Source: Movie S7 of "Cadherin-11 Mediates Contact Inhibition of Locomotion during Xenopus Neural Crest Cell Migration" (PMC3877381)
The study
The authors study how cranial neural crest cells of Xenopus laevis embryos respond to contact with one another, and test the part played by the adhesion molecule cadherin-11 (Xcad-11), using whole embryos, transplants, explants and single cells.

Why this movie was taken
It is one of a set of explant confrontation assays, in which two pieces of neural crest tissue are placed next to each other in vitro and filmed. Green is a wildtype explant labelled with the membrane marker GAP43-GFP. Red is an explant labelled with GAP43-mCherry and coinjected with dn-Xcad-11, a full-length Xcad-11 with point mutations designed to block its adhesive function. Yellow marks where the green and red areas overlap. Single panel, spinning disc confocal microscope, 10x air objective. Images every three minutes according to the caption; the printed clock runs from 0 to about 6 h 43 min. Scale bar 50 µm.

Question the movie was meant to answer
How do a wildtype explant and a dn-Xcad-11 explant behave towards each other over time when in contact, and does the area they share change?

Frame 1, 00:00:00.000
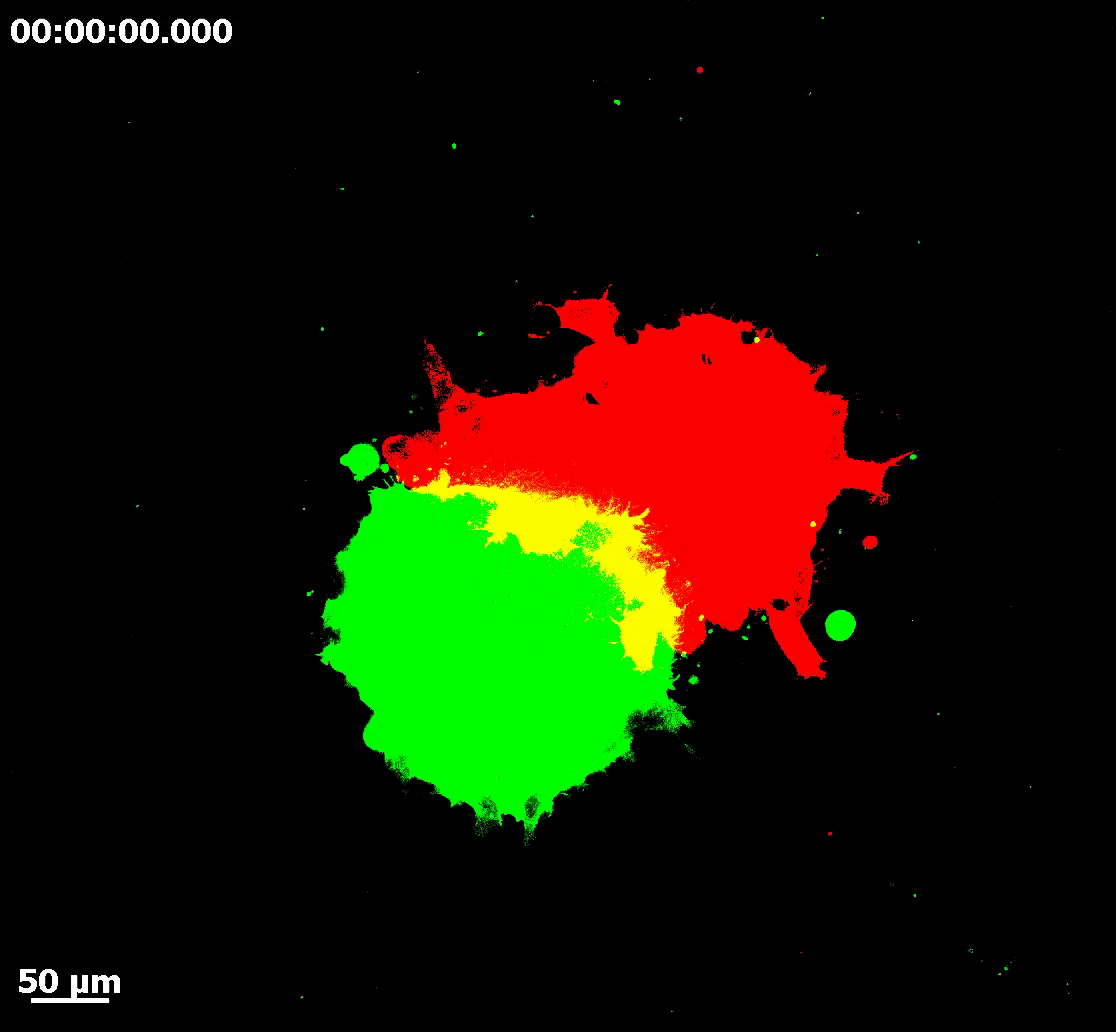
Two pieces of cranial neural crest have met on a culture surface, one wildtype (GAP43-GFP) and one expressing dn-Xcad-11 (GAP43-mCherry). These cells are migratory and mesenchymal, yet remain loosely joined by cadherins. In other neural crest work, colliding cells show contact inhibition of locomotion: contact signalling, including N-cadherin and non-canonical Wnt/PCP, lowers Rac and raises RhoA at the touching side, so protrusions collapse there and form on the free side. Single cells then move apart, whereas two normal explants mainly fail to mix and overlap very little (PMC4552721). The experiment asks whether that response still works when one partner's cadherin-11 cannot adhere properly.

At the start, both groups are attached and cohesive, and protrusive at their free edges: wildtype cells extend short, ragged lamellae, while the dn-Xcad-11 group sends out several longer, isolated processes or elongated cells. The two already share a curved contact zone, roughly 200 µm long and up to about 40 µm deep, probably one or two cells. It covers about 16% of the wildtype explant, against about 4% at the start of the study's wildtype pair, so some overlap arose before filming. Its spiky border suggests that protrusions reach across. This overlap could mean cells intermingling or one sheet lying over the other; the flat, mask-like signal hides individual cells, so the two cannot be separated. Whether the shared area grows or shrinks is the readout.

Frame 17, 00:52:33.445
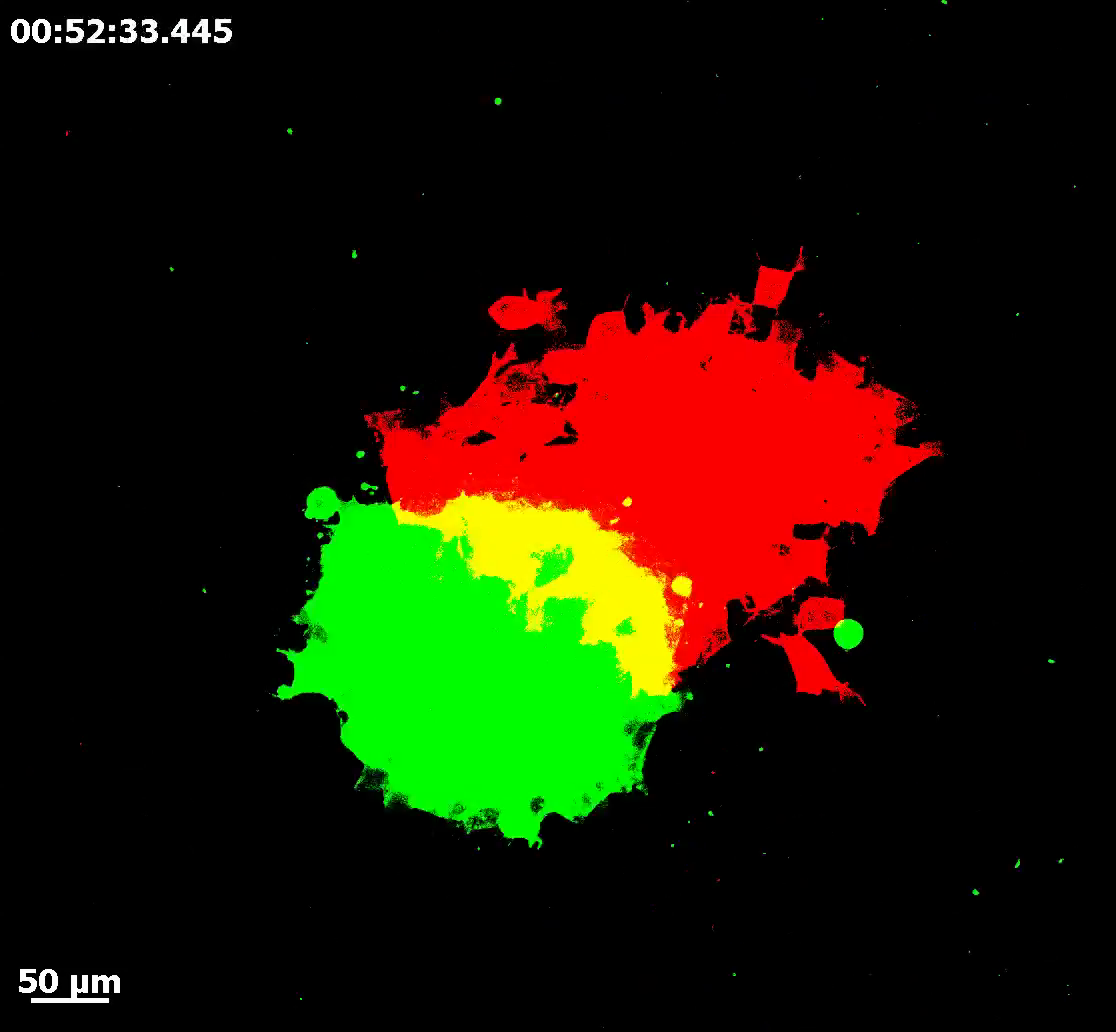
The dn-Xcad-11 cells are advancing into wildtype territory, so the two groups are not separating after nearly an hour of contact. The shared zone has deepened to about 50–70 µm in places, mostly at its inner border, where blunt fingers of the dn-Xcad-11 group reach into the wildtype explant. The wildtype edge inside the mutant group has barely advanced; it has lost many spikes and pulled back slightly at its corner. Wildtype cells have instead extended protrusions on the free side away from contact, a polarity that would fit contact inhibition in that partner, though the advance suggests the dn-Xcad-11 cells are responding weakly.

The dn-Xcad-11 group is also loosening: gaps open at its outer margin and a few cells stand apart, supporting the earlier reading of some processes as elongated cells. Weaker cadherin-11 adhesion probably contributes, but normal dispersal could look similar. Overlap still cannot distinguish intermingling from cells crawling over or under one another.

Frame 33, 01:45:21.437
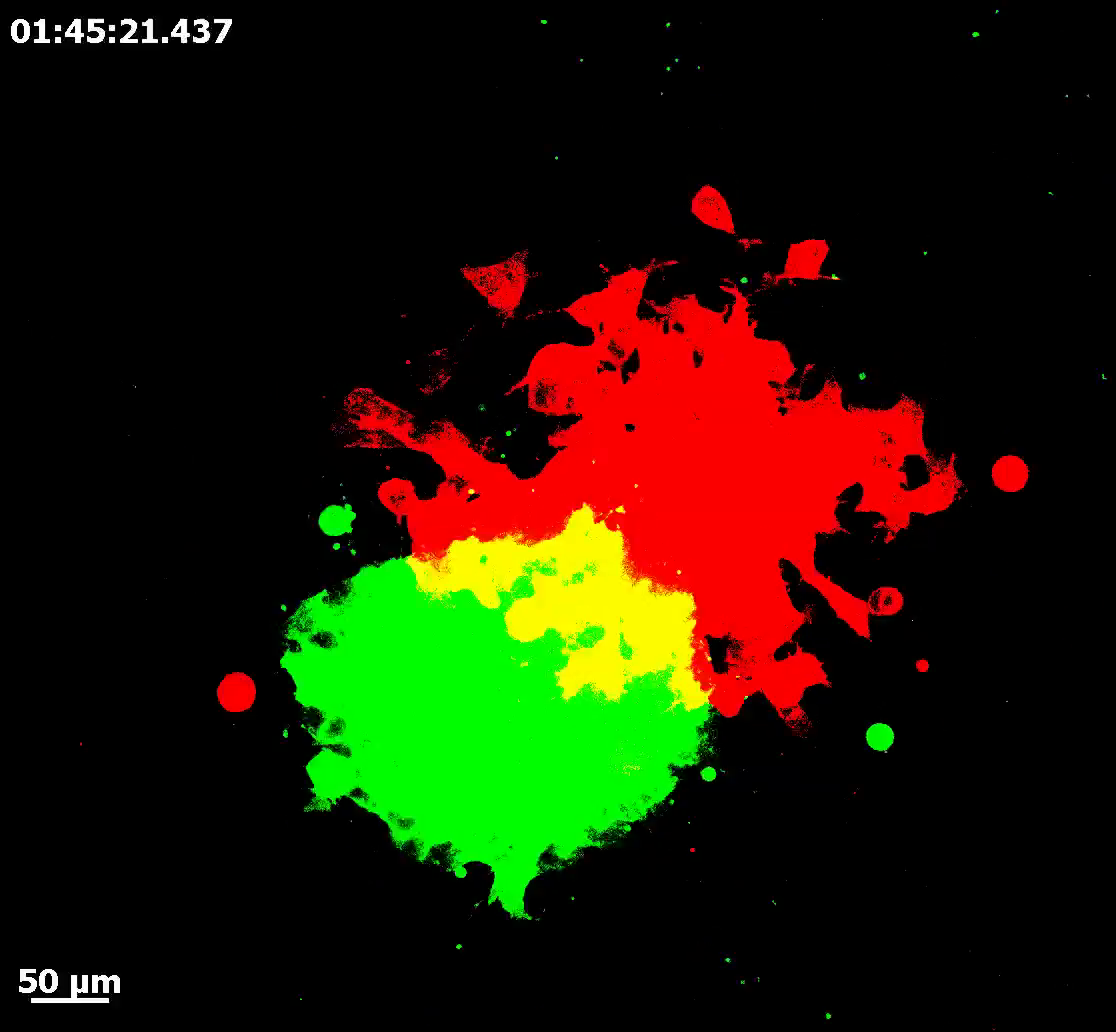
The dn-Xcad-11 cells keep pushing into the wildtype explant, but the gain is slowing. Their blunt fingers deepened the shared zone until about 1:20–1:30, to roughly 90–100 µm at its deepest. Since then one finger has drawn back while another advanced and wildtype-only gaps filled in, so total overlap is only modestly larger. Cells at this front are probably exchanging places and probing rather than moving as a fixed block.

Invasion is not wholly one-way, as I implied earlier: wildtype cells have pushed a pointed lobe into the mutant group. In the last ten minutes, however, the wildtype explant withdrew its far corner of the contact by about 30 µm and extended a broad protrusion on its opposite, free side, again consistent with contact inhibition.

Wildtype cells remain one coherent sheet, whereas mutant cells detach and deep clefts open in their group. Weak adhesion may explain this, but cells dispersing outward suggest that the mutants can still migrate apart from each other.

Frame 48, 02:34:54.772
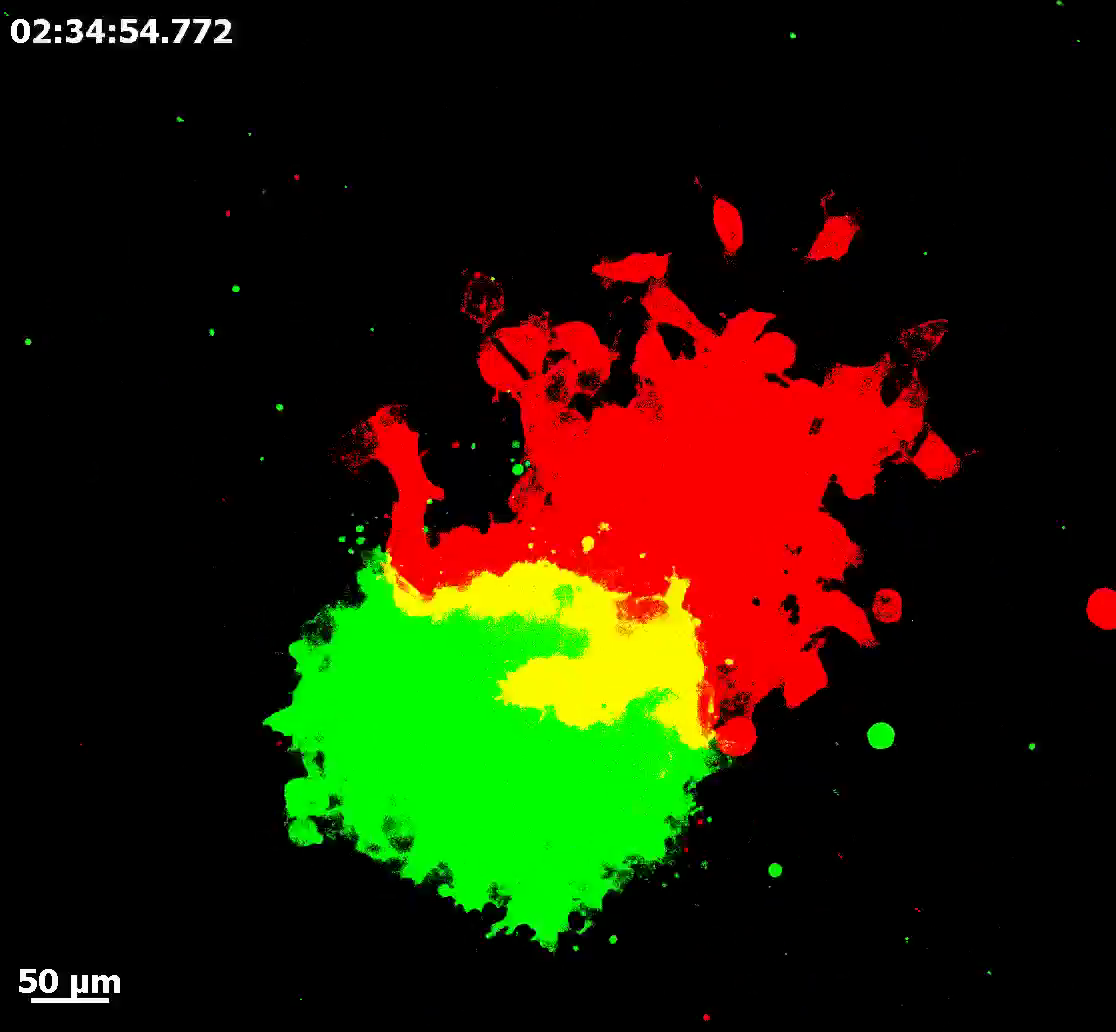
The shared zone has stopped growing and is instead being carried toward the wildtype side. Between about 2:10 and 2:35 the wildtype cells withdrew the lobe they had pushed into the mutant group, by roughly 30–35 µm, and their free edge opposite the contact advanced by about 20–30 µm along a broad front. The dn-Xcad-11 cells followed: after some back-and-forth their inner front ended about 20 µm further in, with a new sideways finger. Overlap lost on one side is thus roughly replaced on the other. Settled debris stayed put, so this is not stage drift.

This fits a wildtype partner that still repolarises away from contact and a mutant partner that does not retreat, though general outward spreading of the wildtype explant could contribute.

The mutant group's outward dispersal has meanwhile stalled: its detached cells change shape but gain little distance, and at least one elongated cell has rejoined the mass, so its loosening is partly reversible.

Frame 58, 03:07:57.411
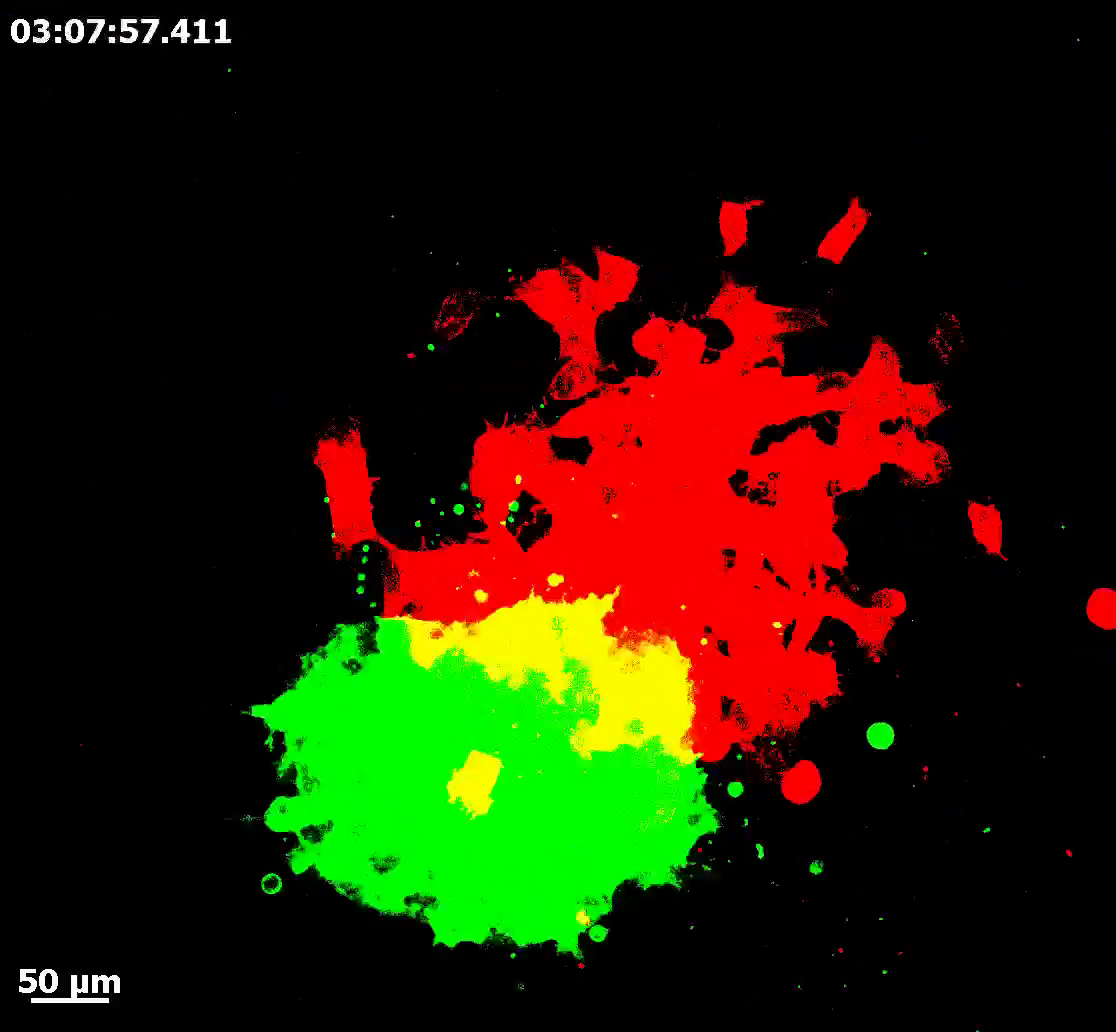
A single dn-Xcad-11 cell, or at most a small cluster, has broken away from its group and is travelling inside the wildtype explant. The sideways finger pinched off by about 2:41, and the roughly 30–40 µm island it left moved a further 65 µm deeper, at about 2–2.5 µm/min without turning back. This exceeds the wildtype contact edge's withdrawal (about 20 µm centrally, 40 µm at the far corner), so it probably migrates actively rather than being only carried. Loss of cohesion would help it detach, and a weak response to wildtype contact would let it continue; whether it goes over, under or between cells remains unresolved.

Total overlap has not grown and looks slightly smaller, because the wildtype edge withdrew and the remaining front lost its finger. Mutant cells now occupy much of the vacated ground.

The mutant group is loosening again: clefts multiply, and one outer cell detached and moved about 50 µm, so the stall I described was temporary, though other cells rejoined neighbours.

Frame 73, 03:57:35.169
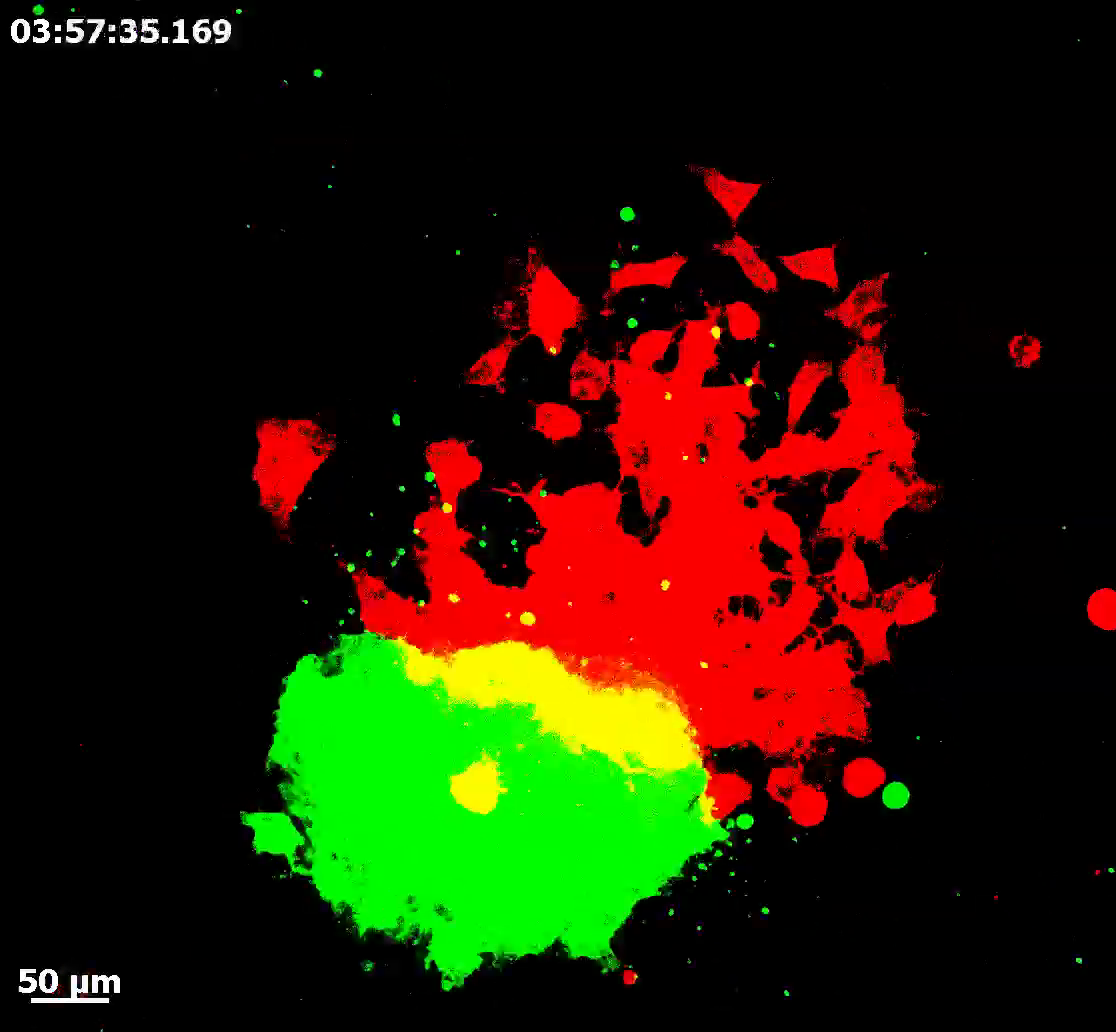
The shared zone is shrinking, mainly because wildtype cells are pulling out of it. Between about 3:24 and 3:41 they withdrew the corner they had held inside the mutant group, and by now their contact edge has retreated roughly 15–45 µm, most along its middle, and become smoother. The dn-Xcad-11 inner front has advanced less, mostly by about 10–25 µm and unevenly, so the shared area has fallen by about a sixth and the overlap is now a band roughly 40–50 µm deep. Mutant cells fill the vacated ground and no gap opens. This fits protrusion collapse in wildtype cells without mutant retreat, although relaxation of an overlying wildtype sheet could look similar.

The mutant island has stopped: it stretches and rounds up but makes almost no net progress, so its earlier directed run was not sustained. Contact with wildtype neighbours on all sides may deny it a free edge.

Outside the contact, mutant cells scatter further. Clefts widen and one isolated cell moves about 40 µm outward, while others return to the mass, suggesting weak, reversible cohesion.

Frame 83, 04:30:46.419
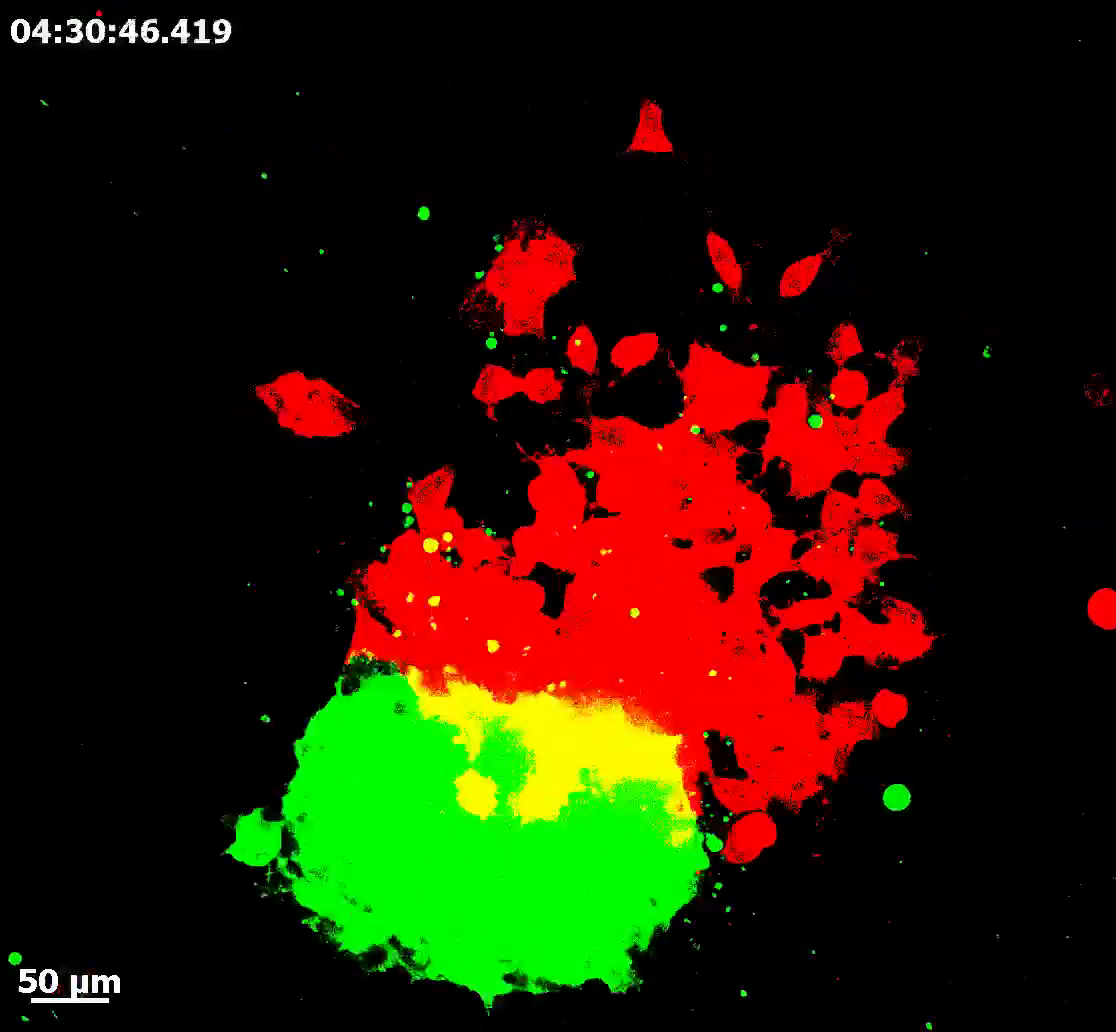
The dn-Xcad-11 cells are reaching deep into the wildtype explant again, but without winning back shared area. From about 4:10 their inner front broke up into fingers. One narrow finger reached the stalled mutant island by about 4:20–4:24, and by 4:30 a broader one beside it lay about 55 µm beyond the earlier front. The island itself hardly moved, so it was approached rather than rejoining the group. Wildtype cells kept withdrawing their contact edge, by about 10–25 µm, while their opposite free edge advanced more modestly. The overlap is now up to about 80 µm deep at the fingers, yet its total area is almost unchanged, because wildtype withdrawal cancels the gain.

This strengthens the case for asymmetric contact behaviour, with wildtype cells retreating and mutants following. Mutant cells also close clefts behind the contact, probably moving into the vacated space, while one outer cell migrates about 65 µm away and others regroup. The mutants therefore remain motile outward too; their defect probably lies in responding to wildtype contact. Layering remains unresolved.

